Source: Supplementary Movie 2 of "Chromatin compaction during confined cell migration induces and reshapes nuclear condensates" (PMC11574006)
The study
The authors film human breast cancer cells (MDA-MB-231) migrating through 2 µm gaps between round pillars in a 5 µm tall PDMS microfluidic device, and ask how squeezing the nucleus affects chromatin and nuclear condensates.

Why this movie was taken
It uses Corelets, a synthetic light-controlled condensate system, as a probe of the deformed nucleus. Cyan is the ferritin core (nuclear-targeted iLID-GFP-FTH1); magenta is FUSN-mCherry-sspB, which carries a disordered region. Blue 488 nm light makes the two bind, which can drive droplet formation. Overlap looks pale or white. Single panel, live fluorescence, 55 frames, printed clock 0.0 to 118.8 s (about 2.2 s per frame). A scale bar is shown; its length is probably 5 µm but is not stated for this movie. The migration direction is not labelled.

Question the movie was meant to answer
Does the distribution of the Corelet components change during blue-light activation in a constricted nucleus, and if so when and where?

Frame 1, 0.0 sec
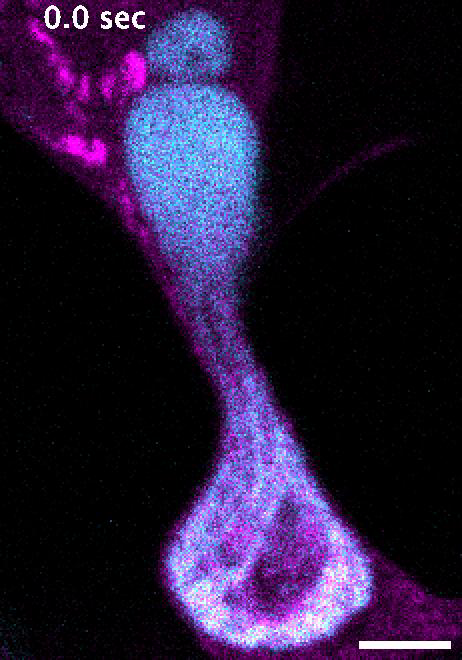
A breast cancer cell has its nucleus caught partway through a 2 µm gap, with two swollen lobes on either side of the pillars joined by a thin neck. Normally the lamina and chromatin resist such squeezing while the more fluid nucleoplasm can shift or push the envelope out into blebs. Corelets probe that altered interior: blue light makes the iLID on each ferritin core bind sspB, loading it with FUSN chains whose mutual attraction can condense cores into droplets, provided the local concentrations suffice and the surrounding chromatin gives room.

The nucleus already differs from end to end. The lobe nearer the scale bar holds both components in a mottled pattern, densest along its far rim, around a core-poor hollow that is probably a nucleolus. The opposite lobe is smooth and core-rich, with about two-thirds of the mottled lobe's FUSN signal, so its FUSN per core is clearly lower; a smaller round compartment sits at its tip. Nuclear blebs in other cells hold about half the DNA density of the nuclear body [PMC11883270], and this smoothness would fit such chromatin-poor nucleoplasm, but chromatin is unlabelled, so this is a guess. FUSN also fills the cytoplasm, where its bright clumps hold almost no core and so are not Corelet droplets.

No discrete intranuclear droplets are visible. This is the near-starting state, although imaging GFP at 488 nm may itself begin activation.

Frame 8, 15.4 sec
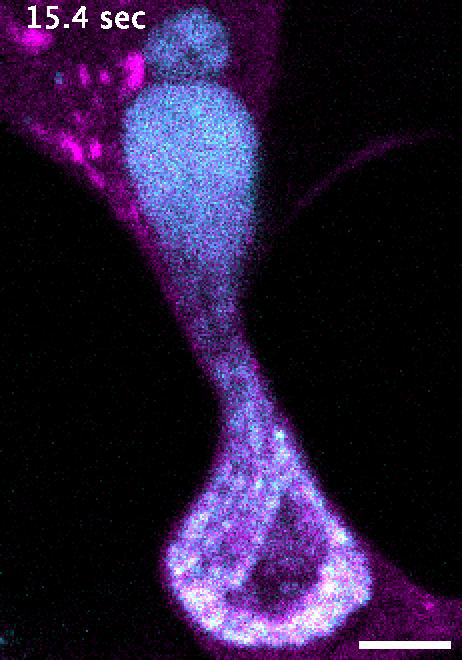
Blue light is probably now tying FUSN to the ferritin cores, and the first sign is a shift of FUSN between compartments. Within about 2 to 4 s FUSN falls by roughly 15% in the core-poor nucleolar hollow and 10% in the core-poor part of the neck, and rises by about 8% in the smooth, core-rich lobe. Cytoplasmic FUSN does not fall, so bleaching cannot explain this; free FUSN is probably being captured where cores are abundant.

Condensation follows only in the mottled lobe. By about 4 to 9 s small core-rich puncta stand out where it narrows toward the neck, and FUSN rises in the same spots; several persist to 15.4 s. Such fast, local appearance fits cores clustering where they already lie.

The smooth lobe gains FUSN yet forms no droplets, and the tip compartment forms none either. The smooth lobe's FUSN per core remains well below the mottled lobe's, so each core probably still carries too few chains to condense.

The neck interior is also moving toward the smooth lobe, by about 0.6 µm in these 15 s if the bar is 5 µm, while the far rim hardly shifts, so the nucleus is probably being drawn through the gap. Cytoplasmic FUSN clumps move and break apart, more like organelles or aggregates than light-induced droplets.

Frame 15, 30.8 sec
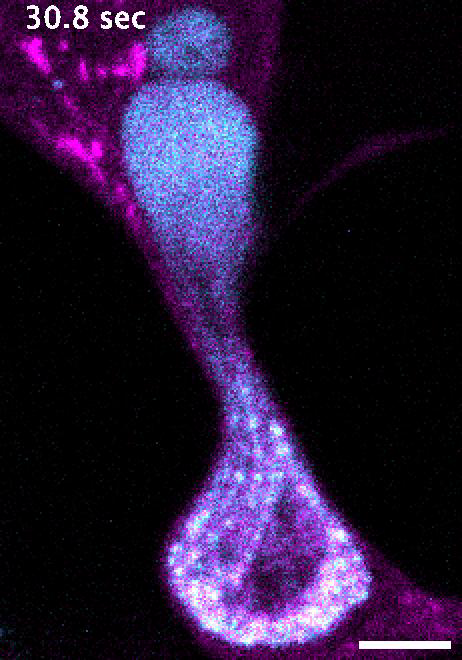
Condensation is now spreading through the mottled lobe, as cores loaded with FUSN gather into many small droplets. From about 17 to 22 s, puncta containing both components multiply where this lobe narrows, some lined up along the neck's axis. By 30.8 s they are more distinct, reach toward the adjoining neck and also stud the lobe's rim.

These droplets ride on moving material. Those nearest the neck travel about 0.4 to 0.7 µm toward the smooth lobe in this interval if the bar is 5 µm, those deeper in the shoulder about 0.3 µm, and the far rim hardly at all. They keep their order without obvious merging. In U2OS nuclei, chromatin organisation sets how mobile Corelet droplets are and how fast they coarsen [PMC12254321]. Here stretched chromatin is probably carrying trapped droplets, and might even align them, though it is unlabelled.

The presumed nucleolus still excludes cores, so droplets form around it.

The smooth lobe keeps the FUSN it gained, now roughly 10% or more above the start, and the tip compartment is almost unchanged, yet neither forms droplets. The outer shape of the nucleus holds nearly steady while its interior slides through the neck.

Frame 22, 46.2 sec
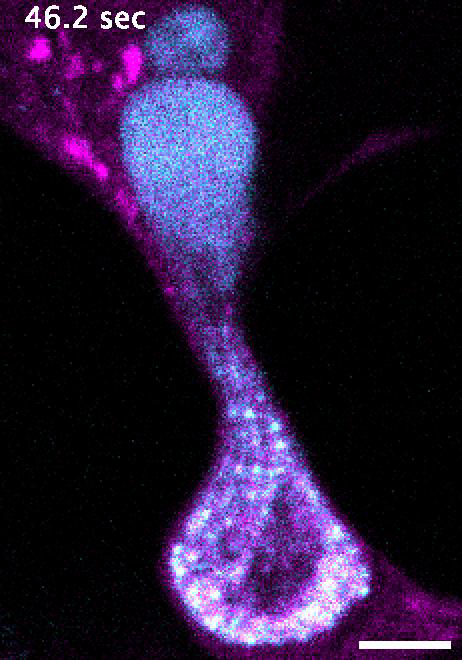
The mottled lobe is now mainly enriching droplets it already has, probably as each draws loaded cores and FUSN from its surroundings, while more become distinct in the neck. Droplets brighten against their background in both components but keep an apparent width near 0.4 µm if the bar is 5 µm, so any growth in size lies below the resolution. The rim resolves into coarser patches rich in both components. I see no clear fusion, although some rim droplets may merge unresolved.

The whole neck-side group keeps travelling toward the smooth lobe, about 0.7 µm in the neck, 0.3 to 0.6 µm through the shoulder and very little at the far rim. The neck material is therefore being stretched as it is drawn in, at roughly 0.05 µm per second at its fastest.

A core-poor band lies ahead of these droplets. It has become emptier of cores since the start and advances with the material behind it, while the core-rich edge of the smooth lobe recedes. This probably marks chromatin that excludes cores entering from the neck, though chromatin is unlabelled.

The smooth lobe and its tip compartment still form no droplets. Since the other lobe responded within about 10 s, a simple delay looks less likely; too little FUSN per core remains the better explanation. The smooth lobe's FUSN level is now flat, and the two lobes show no visible equalising of cores.

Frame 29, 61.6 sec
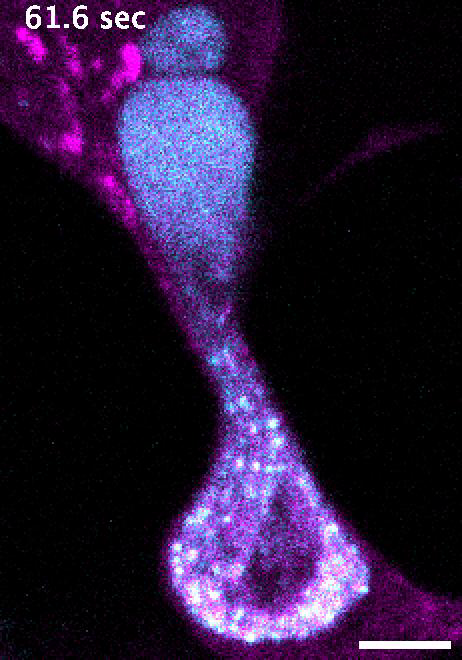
The mottled lobe keeps enriching its droplets, and those in the neck continue to ride on moving nuclear material. Between 46 and 62 s the neck droplets travel about 0.6 to 0.8 µm toward the smooth lobe if the bar is 5 µm, while those deeper in the shoulder move about 0.2 to 0.3 µm. The outer nucleus shifts only 0.1 to 0.2 µm, so whole-cell drift cannot explain this. Chromatin is probably being drawn into the constriction, carrying trapped droplets with it, though fluid flow through the neck is also possible.

The rim droplets become more distinct, consistent with continued local capture of both components or unresolved merging. Ahead of the leading droplets, a faint punctum has appeared in the core-poor band, so this band is not entirely free of condensation; its dimness probably reflects scarce cores.

The smooth lobe still condenses nothing. Its FUSN rises by a further 3% or so while its core signal falls by a similar amount. The FUSN rise cannot come from GFP bleaching, so cores there are probably still capturing chains slowly; the core loss may be bleaching. The tip compartment likewise stays droplet-free.

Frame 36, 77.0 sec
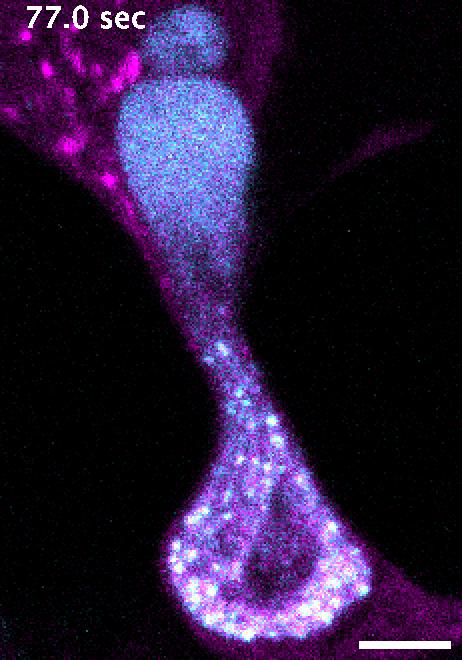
The material in the neck keeps stretching toward the smooth lobe and carrying its droplets along. The leading pair, now at the narrowest stretch, advances by about 0.4 µm if the bar is 5 µm, slower than in the previous interval. Droplets just behind move somewhat less, those at the shoulder creep only slightly, and the far-rim droplets barely move. This graded motion, with neighbouring droplets keeping their order, supports the earlier idea of trapped droplets riding on chromatin drawn into the gap, though fluid flow fastest at the narrowest point could look similar.

Condensation also continues: the leading droplets brighten gradually, probably by capturing more loaded cores, although a focus change could contribute. Rim droplets brighten little more on average, and I can follow no clear fusion. One bright spot behind the leading pair instead separates into two.

The smooth lobe and tip compartment still form none, and the smooth lobe's FUSN holds at its raised level without further clear gain. A core-poor zone persists between the advancing droplets and the smooth lobe, broken only by the faint punctum ahead of the pair, so the two interiors remain distinct.

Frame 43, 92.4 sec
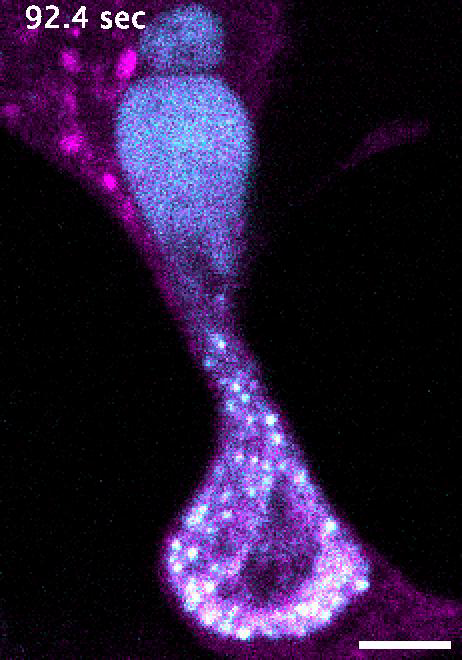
The constricted nucleus continues to feed material into the neck, and its droplets still travel toward the smooth lobe. The leading pair and the group just behind it each advance by about 0.3 to 0.4 µm if the bar is 5 µm, keeping their order, while the shoulder droplets barely move. Motion this local and graded fits chromatin stretching into the gap with droplets trapped in it, although flow through the neck remains possible.

The faint punctum ahead of the leading pair also moves forward, about as far or slightly farther, so the core-poor zone travels with the neck material. Behind it, droplets in the neck separate into sharper points and brighten as local condensation continues, while the rim changes little, suggesting that enrichment there has nearly stopped.

The smooth lobe still forms no droplets, and its cores meet the core-poor zone along an uneven boundary that has been pushed back toward the lobe's tip since the start. Free mixing should have blurred that boundary by now, so something, perhaps the advancing chromatin, probably excludes the cores.

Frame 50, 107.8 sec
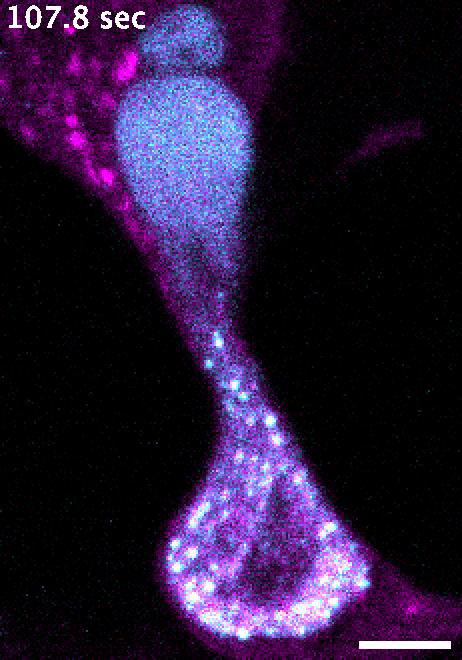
The nuclear material in the neck has nearly stopped advancing. The leading droplets and the group behind them creep at most about 0.1 µm toward the smooth lobe, if the bar is 5 µm, against roughly 0.3 to 0.4 µm in the previous interval, and the shoulder droplets hold position. If the droplets are trapped in chromatin, its pull into the gap may now be balanced by elastic resistance, though a pause in the cell's pulling would look the same.

Condensation also looks close to a plateau. Droplets stay distinct and in order, and at the shoulder some dim while others brighten, leaving their average contrast unchanged; small focus changes could account for such differences. Part of the rim forms a more continuous streak, without resolvable fusion.

The smooth lobe still forms no droplets and keeps its abundant cores and its raised FUSN, so the two ends remain unmixed. In the cytoplasm, FUSN clumps beside it keep shifting and changing shape, showing that the cell remains active around an almost stationary nucleus.

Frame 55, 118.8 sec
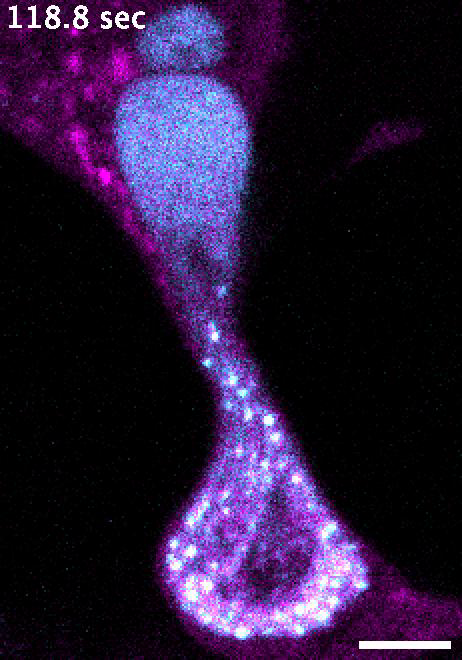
The nucleus has resumed feeding material into the neck after its pause. From about 108 s the leading pair advances by roughly 0.3 to 0.4 µm toward the smooth lobe and the group behind it by 0.2 to 0.3 µm, if the bar is 5 µm. Shoulder and far-rim droplets barely move. This start-stop motion is more like a chromatin network yielding in steps, or intermittent pulling by the cell, than steady flow.

The punctum ahead of the leading pair also brightens and now clearly holds both components, so condensation continues slowly even where cores are scarce, though focus could contribute. Part of the rim streak again resolves into separate droplets, which weakens the case for merging there.

After about two minutes of probable activation, the smooth lobe and tip compartment have formed no droplets, although the smooth lobe now holds about 17% more FUSN signal than at the start. Condensation started within about 10 s in the FUSN-rich lobe and reached the neck partly by droplets being carried there, leaving the two ends distinct.

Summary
The squeezed breast cancer nucleus behaves as two connected but unequal compartments. Blue light lets each ferritin core bind FUSN chains, and sufficiently loaded cores condense. At 0.0 s the mottled lobe holds both components around a presumed nucleolus, whereas the smooth lobe is core-rich with about half as much FUSN per core. Within about 2 to 4 s FUSN leaves the core-poor nucleolar hollow and rises in the smooth lobe. Puncta then appear in the mottled lobe at about 4 to 9 s, multiply by 30.8 s, and brighten until about 60 s at the rim and 80 to 90 s at the shoulder, without resolvable growth in width and with no fusion I could follow.

From the first seconds the neck interior moves toward the smooth lobe, carrying droplets in order. It travels about 0.05 µm per second until about 55 s, slows, pauses around 92 to 106 s and resumes. Neck material covers roughly 3 to 4 µm in all, if the bar is 5 µm; from 61.6 to 118.8 s the leading pair advances about 1.1 µm. Both ends of the nucleus shift the same way by roughly half a micrometre. The neck outpaces them, probably because chromatin carrying trapped droplets is drawn through.

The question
Yes. The first change, within 2 to 4 s, is FUSN moving from core-poor to core-rich nucleoplasm. The second, from about 4 to 9 s, is both components gathering into shared droplets in the FUSN-rich lobe and its neck side. Comparing 0.0 with 30.8 s shows the onset; 61.6, 92.4 and 118.8 s show enrichment and advance into the neck. The smooth lobe gains about 17% FUSN signal by the end, a rise that GFP bleaching cannot produce, yet it and the tip form no droplets.

The movie answers when and where clearly, but why only partly. Low FUSN per core is my preferred explanation for the silent lobe, since even after its gain it stays below the mottled lobe. Chromatin is unlabelled, the light onset is unmarked, and no unconstricted or unactivated nucleus is shown, so neither deformation nor light is proven as the cause.

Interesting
First, the lobes differ before condensation and remain unmixed. The core-poor band between them loses cores and advances with the neck material, while the core-rich edge of the smooth lobe retreats by about 1.6 µm. Entering chromatin may exclude cores; the motion is clear, its cause uncertain. In the study's movie of another constricted nucleus, the histone signal was lower in the lobe already through the gap and 53BP1 droplets formed in the rear lobe, which invites comparison. Bleaching one lobe and measuring recovery across the neck, with labelled chromatin, would test this.

Second, neck droplets advance fast, slow and then move in steps, while shoulder droplets lag. Chromatin may yield intermittently, or the cell may pull in bursts; in other confined tumour cells nuclear deformation and recoil produce oscillating speeds [PMC6627020]. I am confident of the motion and the pause, and unsure of the mechanism. Tracking labelled chromatin loci alongside droplets, with and without myosin inhibition, would separate chromatin transport from fluid flow.

Third, droplet brightness nearly levels off, first at the rim and later at the shoulder, while scarce-core droplets in the neck keep brightening. Local supply of loaded cores may run out near the rim, but focus, bleaching and display saturation could mimic this, so confidence is low. Fast volumetric imaging with bleaching correction would test it.

